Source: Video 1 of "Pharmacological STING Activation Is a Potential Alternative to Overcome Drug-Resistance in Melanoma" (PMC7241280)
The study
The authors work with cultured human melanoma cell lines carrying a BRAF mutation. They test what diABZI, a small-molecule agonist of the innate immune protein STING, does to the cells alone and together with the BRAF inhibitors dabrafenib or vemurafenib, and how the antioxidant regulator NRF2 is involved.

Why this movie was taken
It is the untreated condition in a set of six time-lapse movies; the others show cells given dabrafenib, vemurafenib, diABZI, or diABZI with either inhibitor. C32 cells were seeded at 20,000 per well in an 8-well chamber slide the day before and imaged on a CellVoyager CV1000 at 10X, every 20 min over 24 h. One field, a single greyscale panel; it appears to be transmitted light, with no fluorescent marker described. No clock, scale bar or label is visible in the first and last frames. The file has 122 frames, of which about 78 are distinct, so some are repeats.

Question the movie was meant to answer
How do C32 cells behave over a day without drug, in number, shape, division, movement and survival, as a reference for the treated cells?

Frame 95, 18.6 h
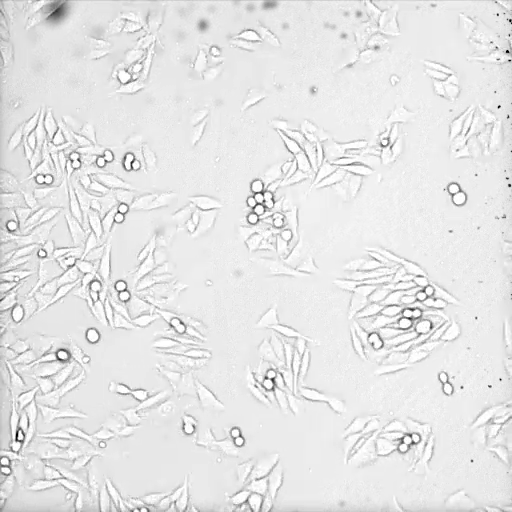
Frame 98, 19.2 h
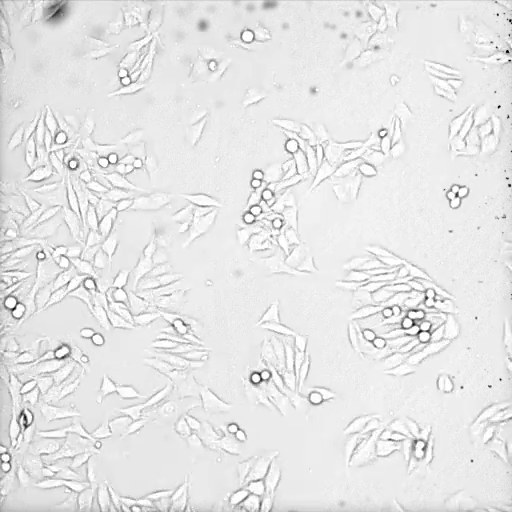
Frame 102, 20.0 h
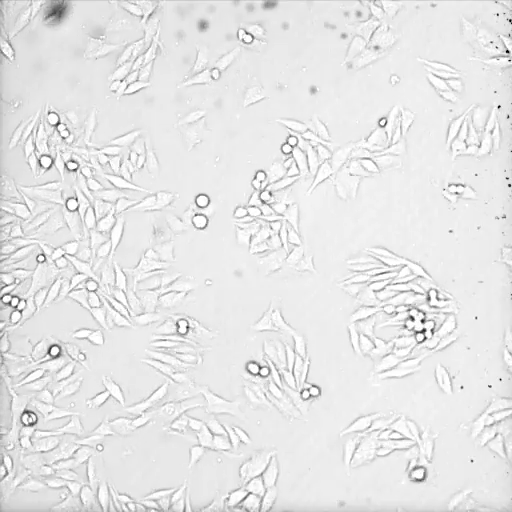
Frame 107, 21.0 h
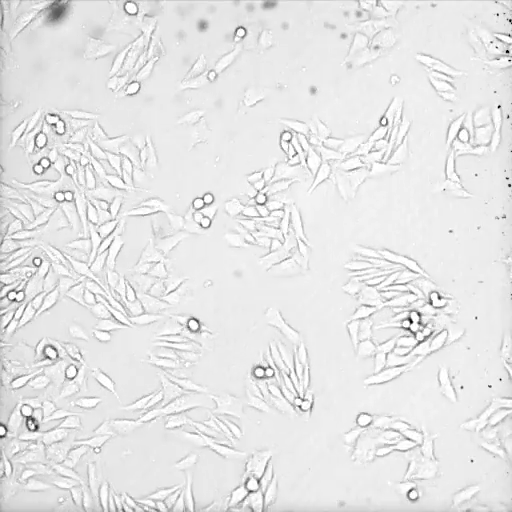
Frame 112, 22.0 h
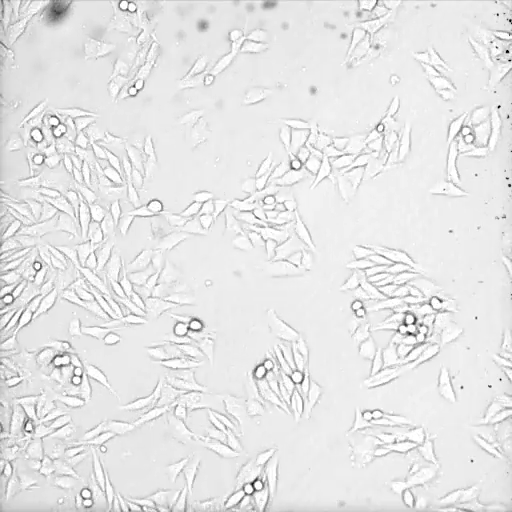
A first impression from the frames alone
A cell enclosing a dark body in projection rounds, cleaves and passes it to one daughter. At about 19.6-20.0 h the dark body lies inside the outline of a round cell. That cell then cleaves, leaving a clean sphere and a daughter over or around the body, and both flatten. If truly internal, this is a tumour cell completing mitosis with a bulky cargo and segregating it asymmetrically. Engulfment by non-professional phagocytes and entosis are known elsewhere; here enclosure is only seen in projection, and the cargo may be a corpse or inert particle.

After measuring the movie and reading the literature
Dividing melanoma cell leaves debris with one daughter
In one untreated melanoma cell, a large dark body lying on or inside it stayed with one of the two daughters through an apparently normal division, but the movie cannot show whether the body was swallowed or only touching the surface.

What cannot be decided comes first: the movie is a single transmitted-light plane, so whether the body is inside the cell is untested, and no measurement here settles it.

A dark-rimmed, teardrop-shaped body sits in the lower-left group from the first frame to the last, moving among spindle-shaped cells. A template from frame 81 matches it at 0.81-0.91 before the event and 0.69-0.74 at the end; clean round cells give 0.47-0.62. It may be a corpse remnant or an inert particle.

At about 19 h a spindle cell beside it rounds up. The body first lies along the cell's side, then near the middle of a complete ring for two time points. Next comes a figure-of-eight with the body in one lobe, then a clean sphere and a lobe crossed by a dark band; both flatten by about 21.5 h, when the teardrop shows a second contour. Interior minimum brightness is 75-87 in the cargo lobe and 153-243 in its sister. The sequence holds on distinct frames. The observation is real, in 1 of 1 event.

Several measurements do not support enclosure. The template match drops to near background during mitosis, so identity rests on position. The cargo daughter is larger at one time point and smaller at the next. Cell doublets can score as dark as the event at frame 102. In the one other corpse-adjacent division, a body from a blebbing cell stays near a neighbour for hours and is outside when that neighbour divides, with a visible gap at frames 73-74; a similar body is later beside the progeny, followed by eye only. That case shows lasting proximity; it does not prove attachment. I judge enclosure about 40% likely.

"Segregating asymmetrically" claims too much, since one object must go to one side and n = 1. The cause of association and choice of daughter are untested. The detector that recovers this event found no clear second case in Video_2, with one unclassified object; Videos 3-6 were only glanced at.

The source paper's text search, Figure 4, Fig S3 and the supplement legends do not mention the event. The nearest paper opened reports fibre-bearing cells finishing division and delivering the fibre to one cell; ingested beads in macrophage-like cells distribute by chance; melanoma lines engulf dead cells; entotic hosts are more often multinucleated. What is left is one example in C32 cells. Optical sections with a membrane marker, and many carriers timed against non-carriers, would be the tests.

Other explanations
1. Engulfed in a vacuole and inherited, about 40%. For and against as above.
2. Stuck to the surface, or lying above or below the cell, about 55%. For: eccentric at frame 98; strong contrast at the edges of spindle cells for hours before. Against: centred in two time points and moved with one lobe.
3. Entosis of a live cell, under 3%: the body keeps its shape and shows no cell-like behaviour.
4. Two overlapping cells rather than a division, under 5%: one ring becomes two linked rounded cells that flatten, as in other divisions of the field.
5. Biologically directed segregation: no support and not testable, because n = 1 and a single object must go to one side.
6. Display or duplicate-frame artefact, under 2%.

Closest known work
Nearest: PMC4891019 (passages opened): RPE-1 and LC-HK2 cells with chrysotile fibres; some with fibre in the bridge finish cytokinesis and deliver it to one cell; around 20% of mitotic cells regress. Same: bulky object, completed division, one recipient. Differs: fibre in the bridge, other cell types.
PMC2535564 (passages opened): macrophage-like cells divide with ingested yeast or 3.2 um beads; one outcome is all cargo to one daughter; beads distribute by chance. Differs: phagocytes, known internal cargo.
PMC10453162 (passages opened): melanoma lines engulf dead cells, 2.2-13.0% cell-in-cell when adherent. No division of carriers in the passages returned.
PMC5505699 (passages opened): entotic hosts are more often multinucleated. Differs: live inner cell.
PMC6695441 (abstract only): non-professional phagocytosis by normal cells.
Left as new: only one example in a C32 melanoma cell, with enclosure unproven.

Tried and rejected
Daughter-size test for swallowed volume: reverses between frames 105 and 107, and the carrier radius of 7.5 px is within the 7-8 px seen in other round cells. Rigid-template matching: fails through mitosis. Automatic dark-spot tracking: jumps to cell borders around frames 93-109. Dark-spot list: cut-off sign error, not used. Scripts that failed or returned nothing: checks. Mitotic duration against non-carriers was not measured; rounding to cleavage took about 1.2 h here with no control distribution. No scale bar, so no micrometre sizes.

